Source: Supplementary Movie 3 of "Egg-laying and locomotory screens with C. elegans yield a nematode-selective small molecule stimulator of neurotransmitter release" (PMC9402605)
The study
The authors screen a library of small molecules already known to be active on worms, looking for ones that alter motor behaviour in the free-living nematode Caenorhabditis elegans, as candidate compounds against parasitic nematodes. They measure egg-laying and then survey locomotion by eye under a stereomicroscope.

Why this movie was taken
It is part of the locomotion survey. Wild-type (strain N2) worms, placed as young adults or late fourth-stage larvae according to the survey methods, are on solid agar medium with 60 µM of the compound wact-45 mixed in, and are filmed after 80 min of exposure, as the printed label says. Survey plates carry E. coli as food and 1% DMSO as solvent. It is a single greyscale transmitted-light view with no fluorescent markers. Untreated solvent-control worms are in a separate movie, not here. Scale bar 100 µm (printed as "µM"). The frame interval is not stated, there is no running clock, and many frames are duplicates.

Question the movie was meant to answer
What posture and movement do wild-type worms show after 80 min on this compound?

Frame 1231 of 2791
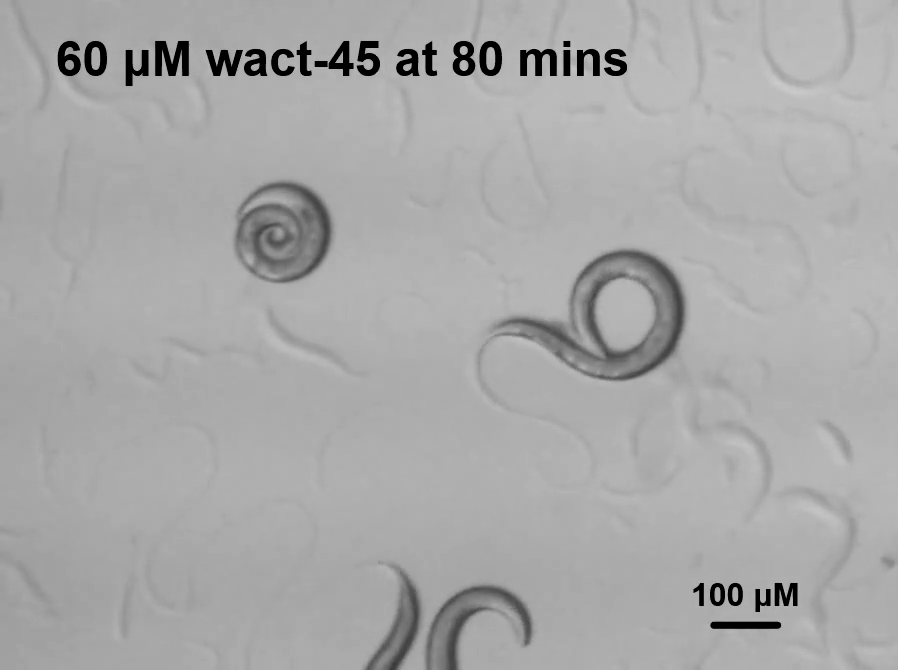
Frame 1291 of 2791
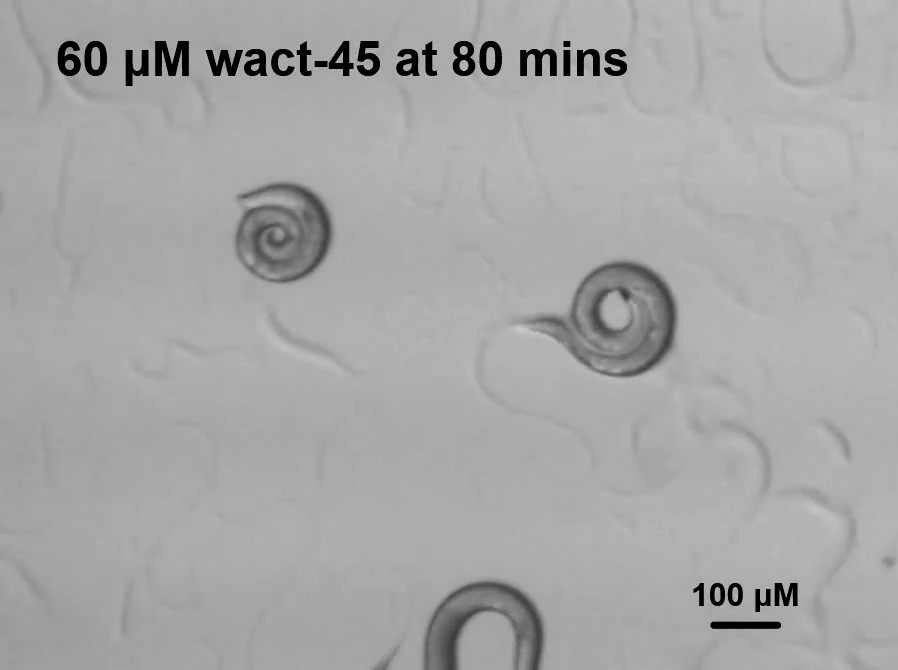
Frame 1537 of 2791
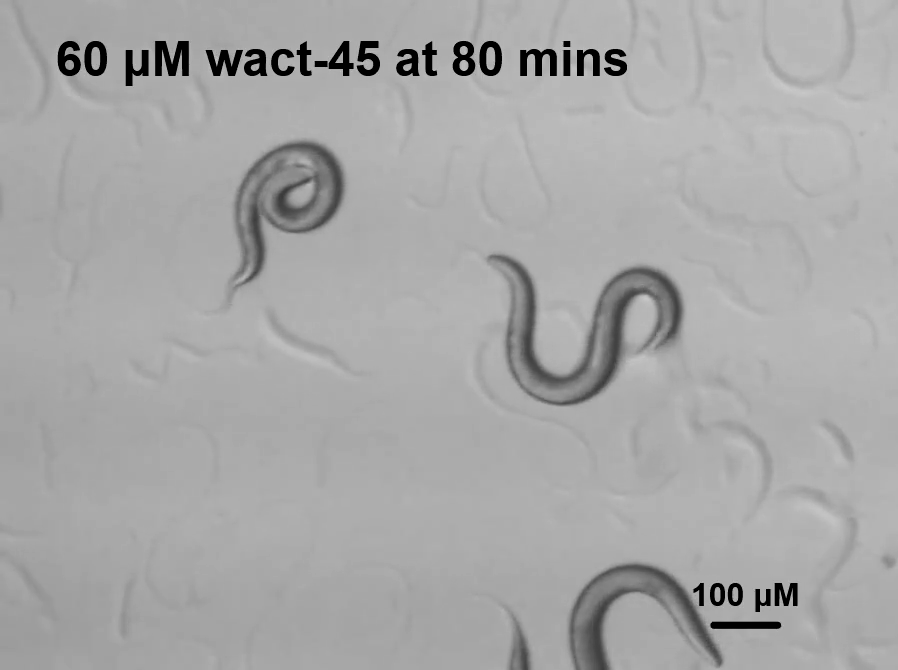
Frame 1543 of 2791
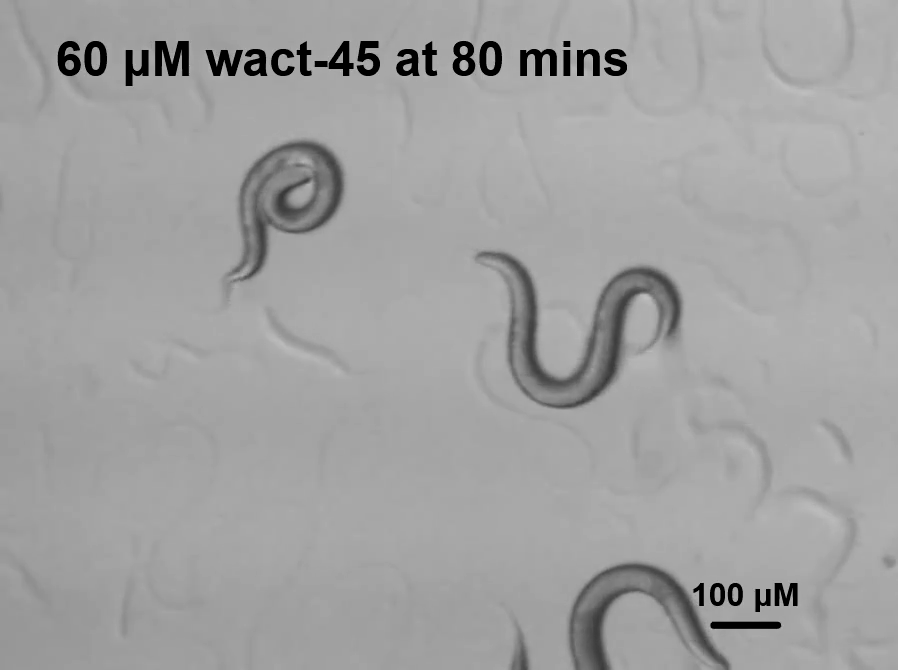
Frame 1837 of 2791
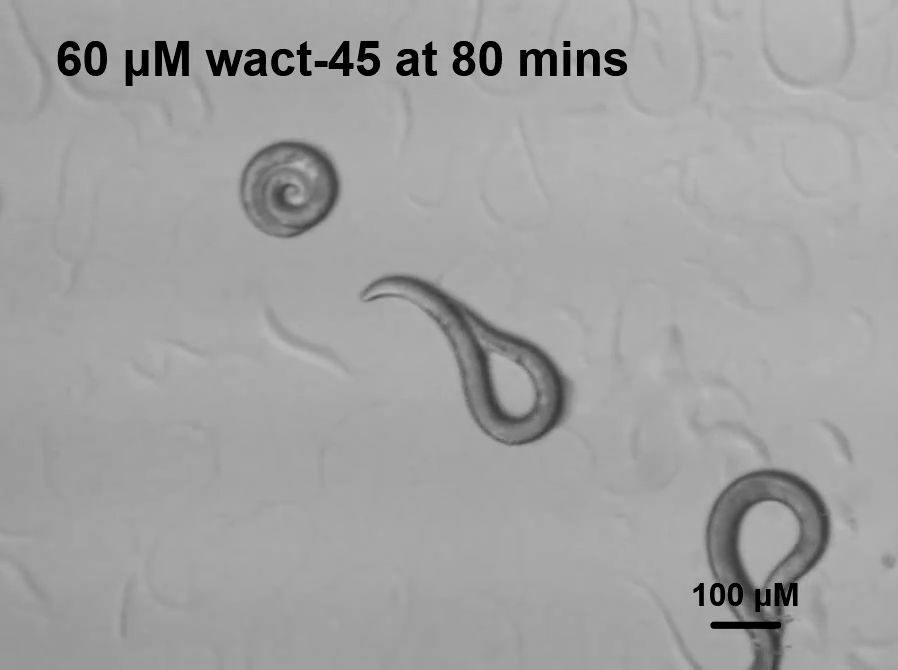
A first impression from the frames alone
One animal makes two opposite coil arrangements: head outermost, then head innermost and wound the other way. Frames: the outer tip lifts at 1291 and leads as the head by 1356; by 1435 it winds into a new coil and by 1674-1754 the whole body is coiled with the tail outside. Inference: a head-in coil can arise by forward propulsion into an unended head bend, as the middle worm shows at 1231-1291. A tail-in coil cannot easily form that way and may come from backward propulsion into a tail bend or from contraction starting at the tail. Coiling may therefore have two routes, and the origin of the first coil is not shown. Note 18 and the summary do not explain it.

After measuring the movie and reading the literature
One worm coils tail-in, then head-in
One drug-treated worm lay curled with its tail at the centre, crawled out, and at once curled the other way with its head at the centre; both kinds of coil, and the idea that they form by backing versus forward crawling, were already published for mutant worms.

The test that matters most cannot be run: the first coil already exists at frame 1, so the direction of travel that made it is unknown. What follows it is clear. In one of three wact-45 worms in view, a motionless spiral lasts from frame 1 to about 1280. At 1291 its outer tip lifts; it is blunt and leads, and the last part out of the centre, at 1381-1401, is a thin tail leaving a trail. The first coil was tail-in. The head then bends the other way, meets the body near 1441 and winds inward, and the tail is wrapped by 1661. The S-shaped body at 1361-1401 shows that the two coils use opposite sides, judged by eye; dorsal and ventral could not be named. The second coil stays tight to about 2510, then partly loosens.

The head-in half of the interpretation is seen: 2 of 2 head-in coils followed from the start arise by forward crawling into a head bend. The tail-in half is inference. For backing: one worm under a different compound, prodded near its head, winds its tail inward while shifting back by eye (movie 6, 3905-4025). Against: no backing was recognised in the main movie, the paper scores wact-45 as not reversal-defective, and that other coil opens within about 200 frames, whereas this one held for at least 1290. In 2 of 2 episodes the forward-crawling middle worm carried a loop back to its tail, though 0 of 2 became a spiral. The claim that forward crawling cannot easily give a tail-in coil is thus too strong. Backing is put at about 0.5. Cause is untested.

The sequence repeats in 0 of 5 other movies, and none is a usable wact-45 repeat.

The source paper records coiling only as a category scored by eye. PMC4595081 already separates head-centred from tail-centred spirals in mutants, shows anterior and posterior coils in an egl-30(gf) animal, and proposes the same two routes. The core idea is known. What is left is one drug-treated worm switching directly between them, with a tail-centred coil held long although those in mutants were released faster. With one event and no time base this is a small lead. Filming wact-45 worms from first exposure, with head touch, would test it.

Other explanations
1. Coil 1 arose in forward crawling, a deep bend passing back to the tail and tightening. For: in 2 of 2 episodes examined closely the forward-moving middle worm carries a closed loop back to its tail (661-741, 981-1056), and its head leaves a head-in coil by crossing its own body (1341-1501). Against: 0 of 2 tightened into a spiral; by eye the loops are about one turn or less and open as the tail slides out. About 0.3. This counts against the finder's 'cannot easily form', without showing a full tail-in spiral forming this way.
2. Static contraction starting at the tail. For: coil 1 is motionless for at least 1290 frames, and Fig. 2 also scores paralysis for wact-45 at 60. Against: the worm crawls out and recoils on the other side. About 0.2.
3. Head and tail misidentified. Against: blunt leading end, tapered trailing end. About 0.03.
4. The animal rolled over, making the opposite side only apparent. Against: opposite bends in one body at 1361-1401. About 0.03.
5. Splicing or playback artefact. Against: continuous movement across 1291-1661. About 0.01.
(1 and 2 compete with backing; 3-5 question the observation.)

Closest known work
PMC4595081 (opened in passages; its figures not viewed) is the nearest. It defines anterior and posterior coils, shows both by an animal carrying egl-30(gf) (Fig. 4A legend), and distinguishes head-centred spirals (unc-8(gf), unc-122) from tail-centred ones (egl-30(gf), unc-77/nca-1(gf)). It proposes that exaggerating an anterior bend gives a static head-centred spiral, perhaps by proprioceptive coupling in forward locomotion, and that reversing into an exaggerated posterior bend gives a tail-centred spiral. Same: both spiral types, both routes, and dorsal versus ventral coils analysed. Different: mutants rather than a drug, and tail-centred spirals there were more rapidly released. It also reports unc-8(gf) anterior coiling while reversing, an exception to the simple rule. Left as new: one wact-45 worm with a long-held tail-centred spiral followed directly by a head-centred one.
PMC5030097 (opened in passages): omega and delta turns in wild type; deep head bends, not locked spirals.
PMC9402605 (source, opened): coiling as a category only.

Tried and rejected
Raw frame differencing: swamped by brightness flicker, replaced by background-subtracted differences. Polar unwrapping: off-centre, second spiral cropped at the top, so it was not used for handedness or turn counts; only the median images were. Movie 5 as a same-compound repeat: label says wact-46. Naming the ventral side: no vulva identified. Two searches for unc-4 backing-coil papers: no directly matching title or abstract, so that recollection is not used. Not run, and no calls remain: midline curvature tracing, tracking of direction of travel in movie 6, dense viewing of movies 1, 2, 4 and 5.

